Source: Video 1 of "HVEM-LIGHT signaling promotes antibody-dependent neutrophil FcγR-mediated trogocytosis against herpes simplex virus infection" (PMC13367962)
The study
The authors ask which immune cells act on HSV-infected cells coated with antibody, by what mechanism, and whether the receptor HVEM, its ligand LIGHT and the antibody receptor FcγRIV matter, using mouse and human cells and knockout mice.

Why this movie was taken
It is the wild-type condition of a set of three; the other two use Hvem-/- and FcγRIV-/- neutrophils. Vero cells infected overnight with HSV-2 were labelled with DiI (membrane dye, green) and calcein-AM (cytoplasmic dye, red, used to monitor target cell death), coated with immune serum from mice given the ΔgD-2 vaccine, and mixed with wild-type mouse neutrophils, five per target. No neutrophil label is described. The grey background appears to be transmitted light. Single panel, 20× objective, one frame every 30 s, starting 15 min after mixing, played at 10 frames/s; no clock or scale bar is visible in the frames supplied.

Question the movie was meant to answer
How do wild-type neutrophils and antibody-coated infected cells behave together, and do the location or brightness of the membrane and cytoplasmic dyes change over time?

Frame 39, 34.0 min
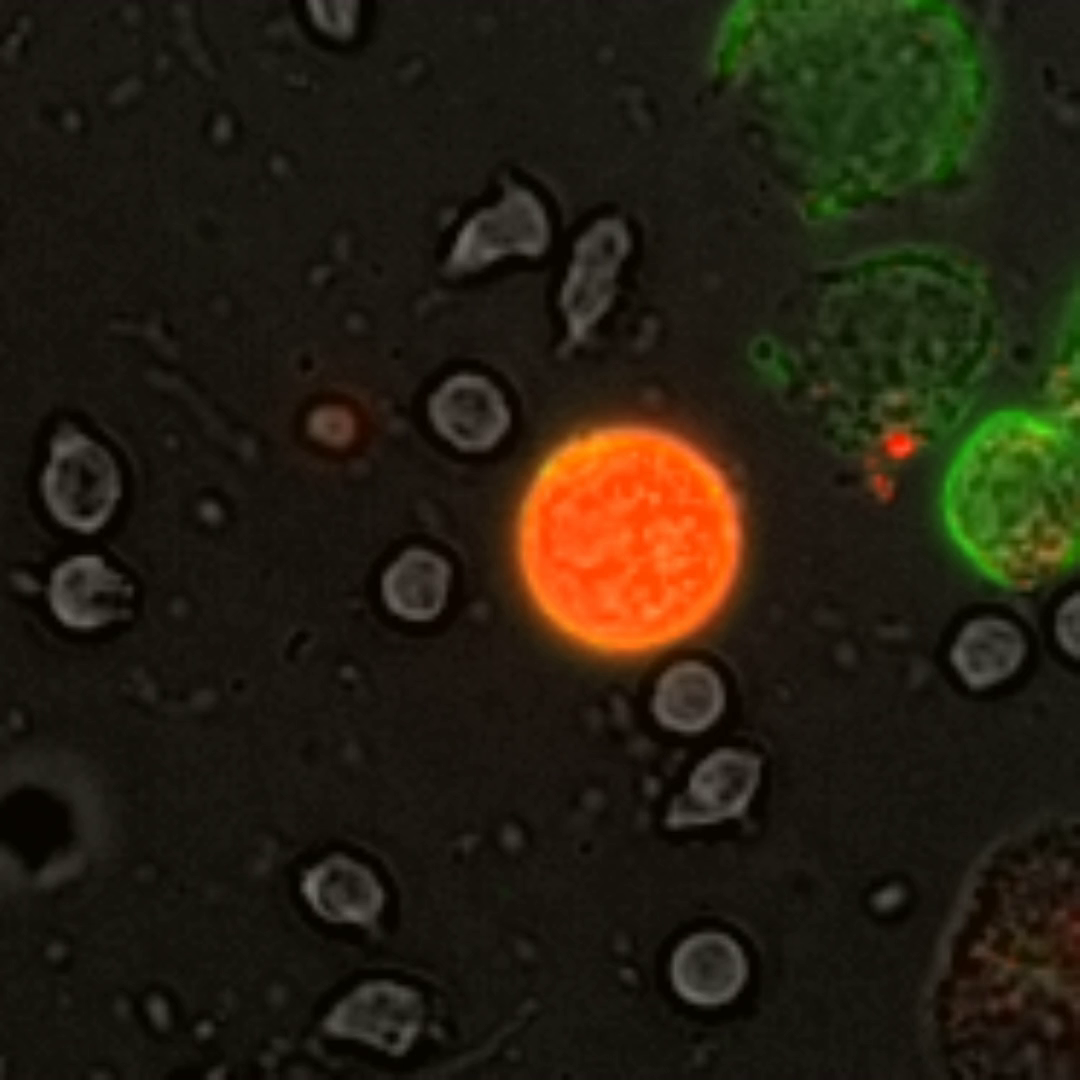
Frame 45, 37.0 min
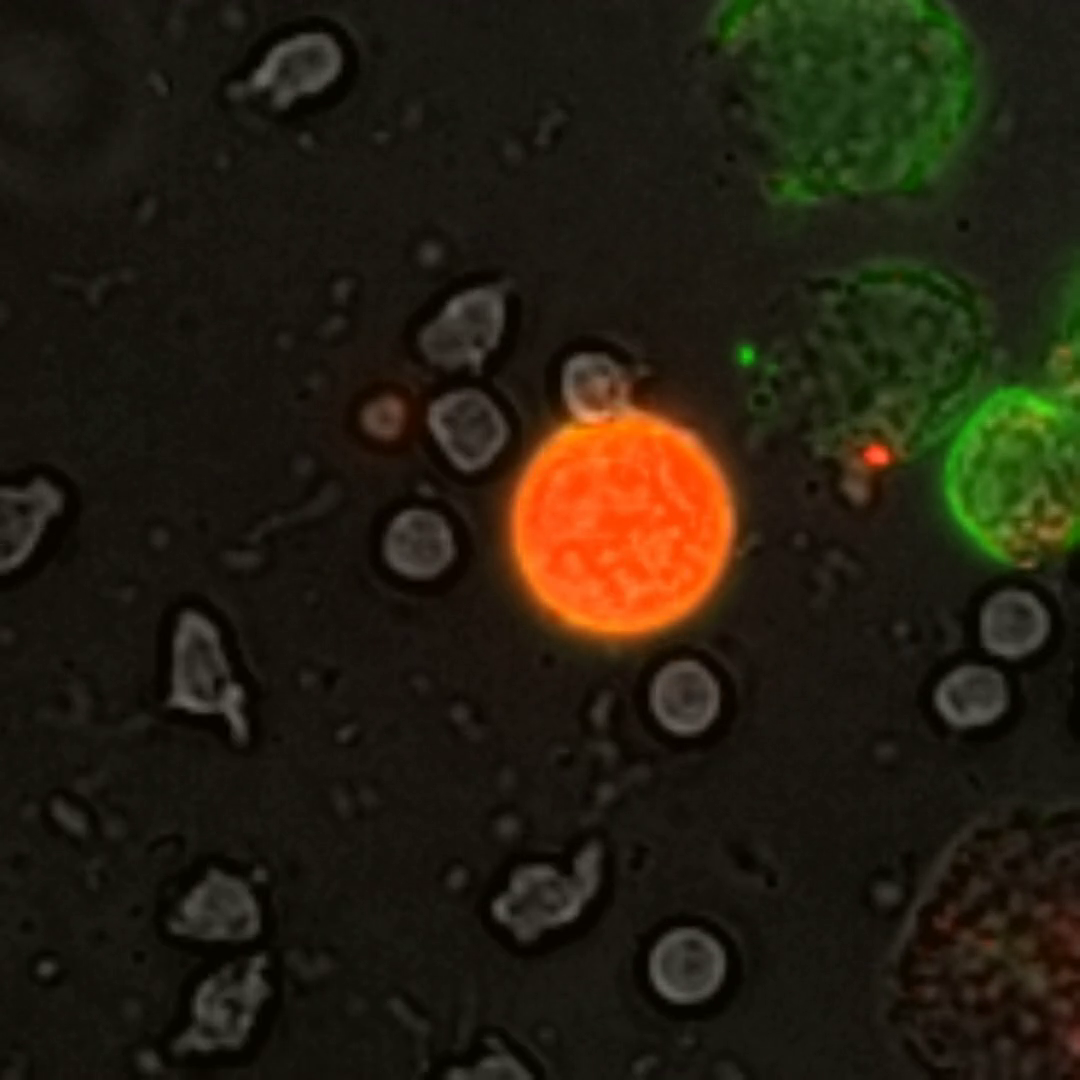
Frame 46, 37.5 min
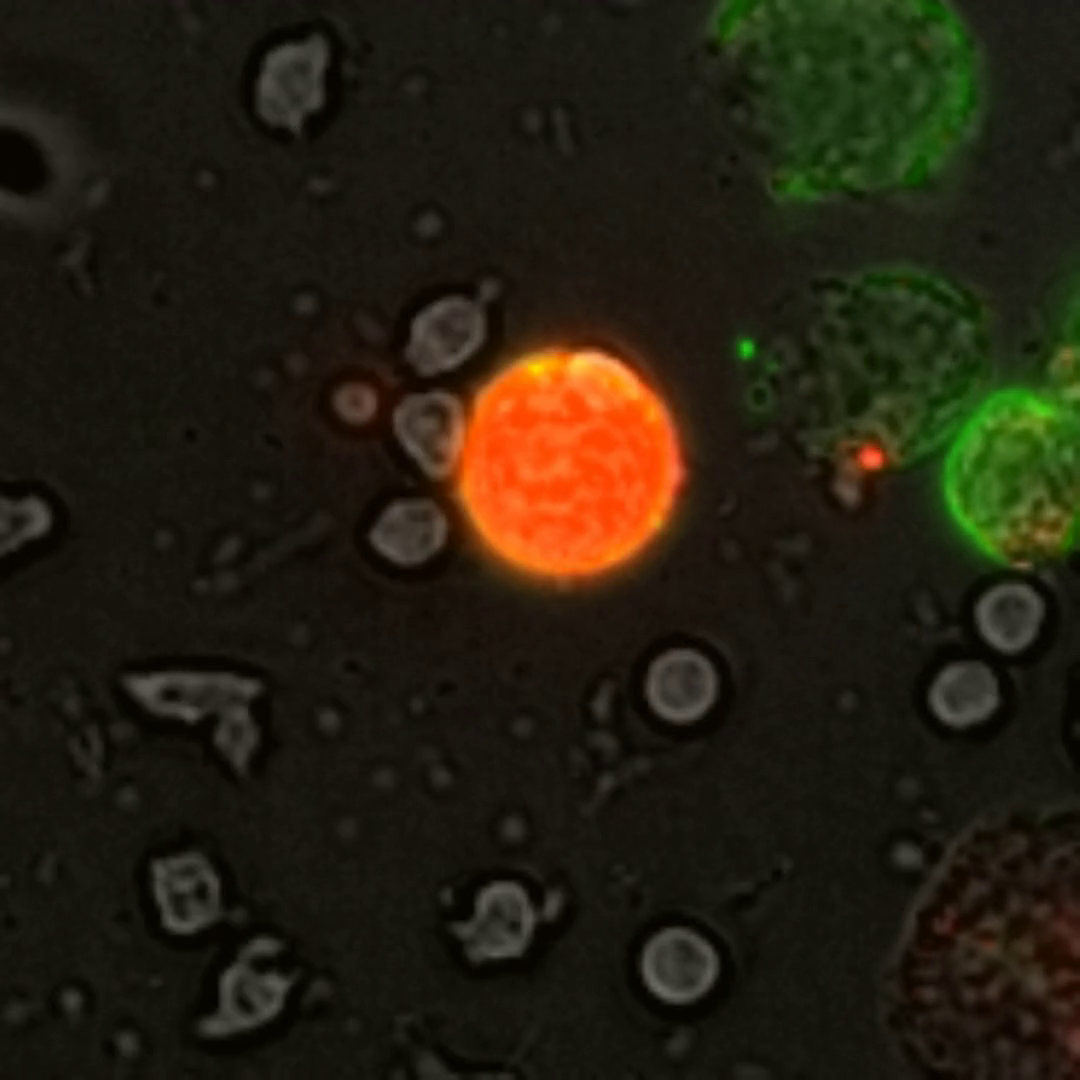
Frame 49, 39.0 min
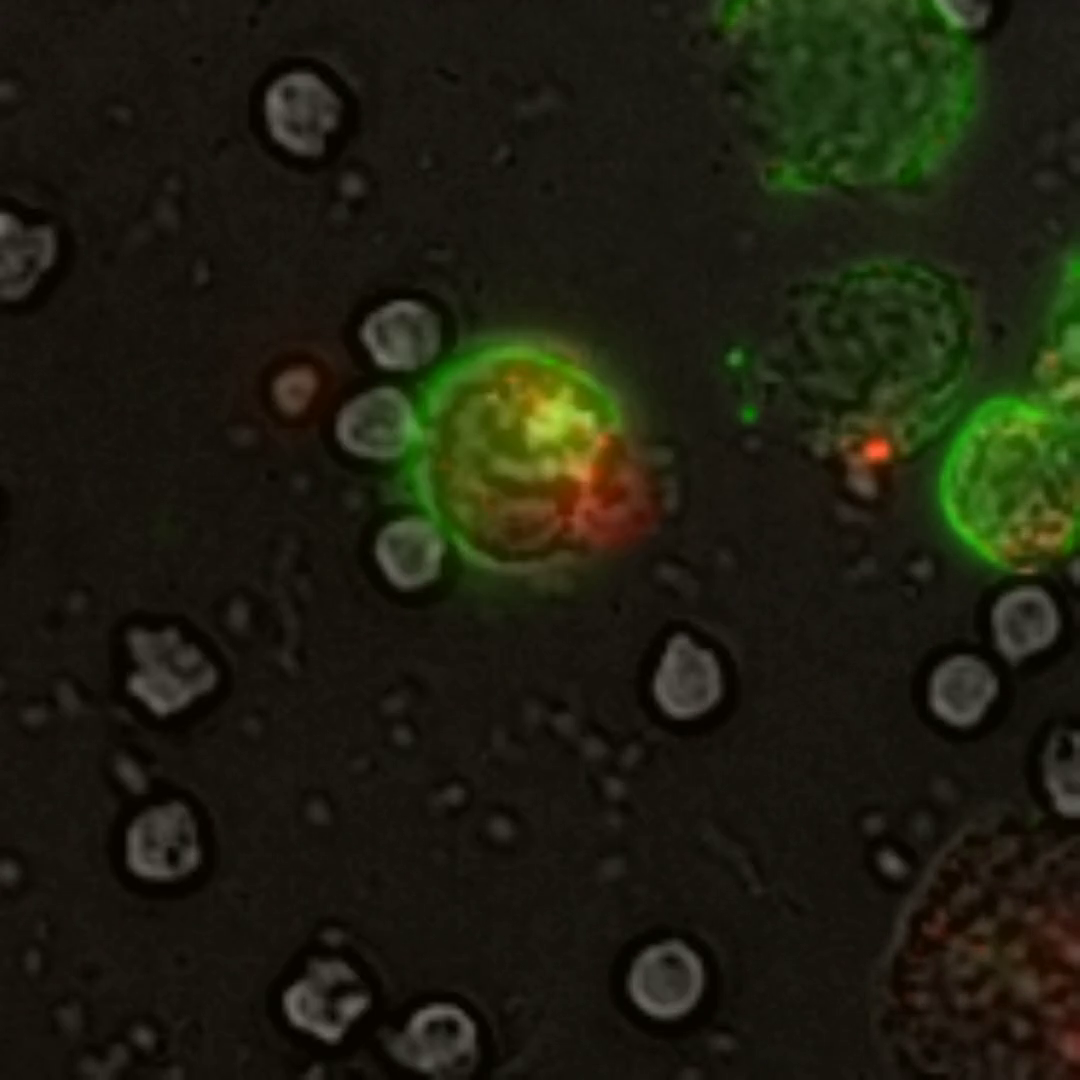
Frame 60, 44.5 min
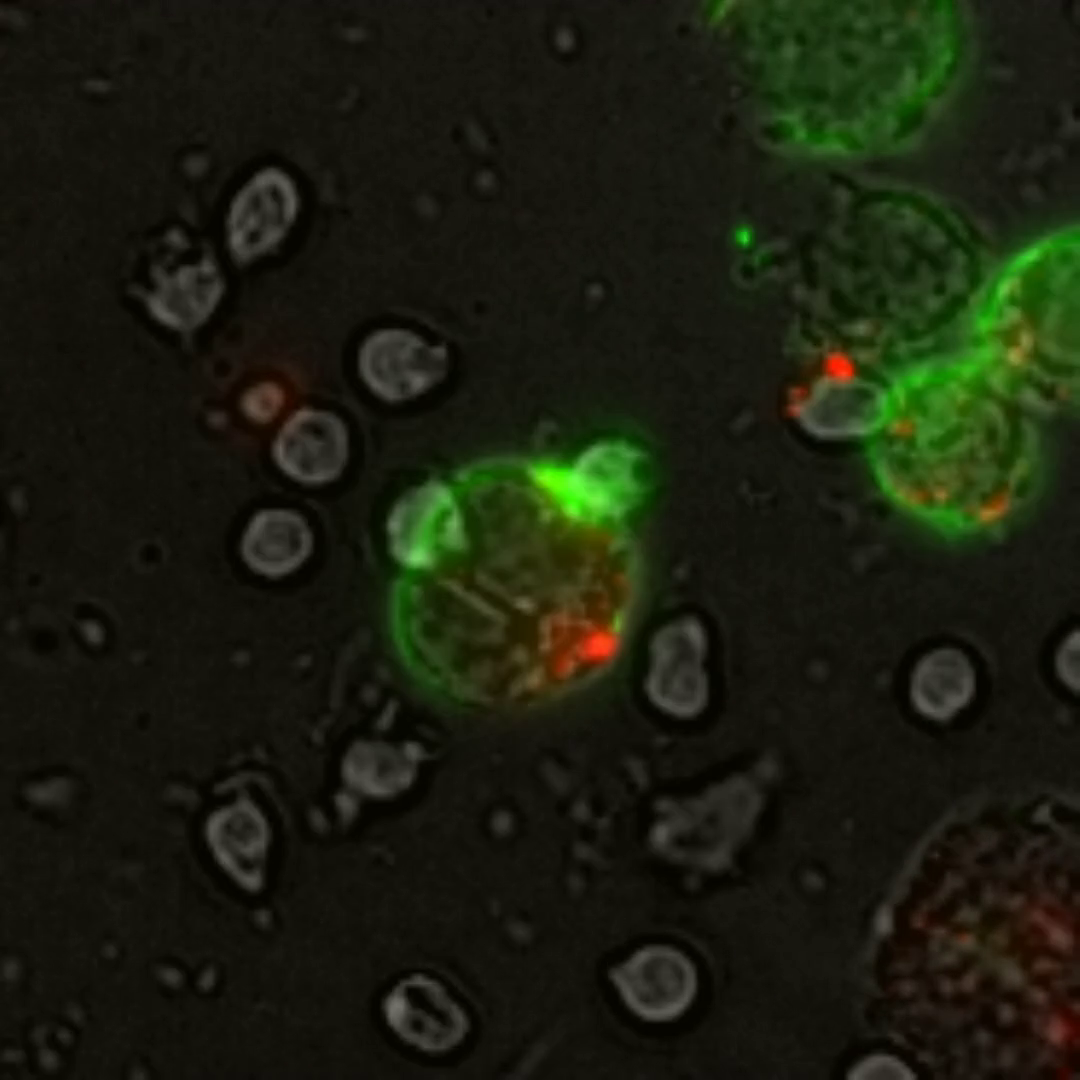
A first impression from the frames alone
Mechanical pull precedes abrupt lysis by about 1.5 min. Frames: the target jumps about a third of its diameter onto the neutrophil between 37.0 and 37.5 min, still full of calcein, and loses most calcein between 38.5 and 39.0 min. Nearby round cells barely move. Inference: actomyosin traction through IgG-bound contacts may help tear a membrane weakened by HSV. The sequence is clear in this one cell; causation is not.

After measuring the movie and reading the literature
Infected cell lurches toward neutrophils before bursting
In one filmed case, an antibody-coated infected cell lurched about a third of its width as a neutrophil attached and burst about 1.5 minutes later, but nothing in these three movies tests whether the tug caused the burst.

What cannot be tested comes first: whether the tug tears the membrane. One wild-type target was filmed from intact to lysed, without force imaging, myosin inhibition or an uninfected target.

What is seen is clear. Until 37.0 min the target hardly moves: its median drift-corrected step is 4% of a diameter, although neutrophils come up to its rim several times. A neutrophil then attaches at the upper rim. Within 30 s the target shifts about 0.3 diameter while that neutrophil stays near drift and becomes a flattened crescent inside the target's outline. It is the largest of 47 steps. Image continuity and three of six neighbours exclude a stage shift or splice.

Three frames later the calcein is gone. The clipped interior could hide a leak, but the unclipped glow outside the edge is flat to frame 48, so loss takes one interval or less, apart from leaks below about 10%. The opening lies beside the flattened neutrophil.

Two findings go against the first reader's wording. The motion points closer to the left neutrophil (12 degrees) than to the upper one (36 degrees), and the other three neighbours moved left with it. A pull by the upper cell is favoured only about evenly over a push or a joint tug.

The companion movies do not settle cause. With Hvem-/- neutrophils, one of two intact targets lysed, at frame 208, after lurches at 205-206. That repeat is weak: it had been lurching since frame 144, so chance gives the same timing about 80% of the time. The other target made 38 lurches and never leaked. Rechecking showed that all 65 lurches came after targets had come together; before frame 144 neither made any in 142 steps each, and neither lysed. In the FcgRIV-/- movie, a joined pair swung up to 0.3 diameter and neither lysed. So movement alone is not sufficient in clumps, while for lone targets the count is one lurch and one lysis among three cells.

The paper already proposes contraction-dependent killing from an MLCK inhibitor, and a review names mechanical force as a suggested cause. Fig. 5D shows this same cell before the jump and after lysis, skipping the event; the supplement text does not mention it. Trichomonas killing shows bites then breach in about 8 min. I rate this a real single event that illustrates a known idea. The deciding test is to score lone targets for lurch and lysis, with and without myosin inhibition, and with uninfected antibody-coated cells.

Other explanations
1. The lurch marks firm FcgR engagement and rupture is a parallel result (bites or other effectors); a sign, not a cause. For: same timing expected; movement without lysis in 1 of 2 Hvem-/- and 2 of 2 FcgRIV-/- targets, all in clumps or pairs. Against: nothing in these data separates it from traction. About 0.5.
2. Pushed, or pulled by left cell B, rather than pulled by A. For: direction 12 deg from B against 36 deg from A; B, the upper-left cell and the red body all moved left. Against: B was separate at frame 45, while A was attached. About 0.3 as the main driver of the motion (this overlaps with rival 1, which concerns cause of lysis).
3. Coincidence of lurch with lysis. The largest of 47 steps falls in the last three 6% of the time (3/47, post hoc, one event). In Hvem-/-, 27 of 64 steps from frame 144 exceed 0.15, so one in the last three is expected about 80% of the time. About 0.15.
4. Stage shift, splice or drift: under 0.02.
5. Defocus or display clipping mimicking calcein loss: under 0.03; green kept, halo flat to frame 48, interior red never recovers.

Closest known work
Nearest opened: PMC9319280 (review, passages): mechanical forces through high-avidity Mac-1 are suggested to disrupt antibody-coated cancer cells in neutrophil trogoptosis. Same idea; differs in target, and no lurch timing in the passages read. PMC13367962 (source, passages): same cell; contraction proposed; no displacement timing. PMC5815619 (passages): neutrophils killing Trichomonas; bites then breach, average 8.3 min over 96 killings; parasite targets, no displacement in passages read. PMC11838726 (passages): target tension steers macrophage trogocytosis; not lysis timing. Abstracts only: PMC10330213, PMC9184626 and PMC10869718. Left as new: one target's lurch, 1-2 min before an abrupt calcein loss, in a single cell.

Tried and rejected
Whole-image phase correlation for drift was unstable; bystander cells and block matching replaced it. Interior red is clipped (about 60% of mask pixels at or above 250); the halo replaced it. The 130-180 px ring was background-dominated. The adjacency classifier in a check marked every wild-type step as 'adjacent' (0 isolated of 47), and I infer it caught the target's own glow; that wild-type label is discarded, and 'lone' for this cell rests on viewing frames 10-56. It also put some Hvem-/- frames for the red target as adjacent as early as 107; the before-144 count does not depend on it. My first reading that Hvem-/- lurches refute the claim was too strong, because a check shows all 65 came after targets came together. Hvem-/- counts near frames 155-157 and 204-207 are approximate (defocus, touching cells). FcgRIV-/- drift rests on a median of 16 patches. A large post-lysis move (frames 58-59, seen) has weak fits (0.34-0.35), so its size is not quoted.

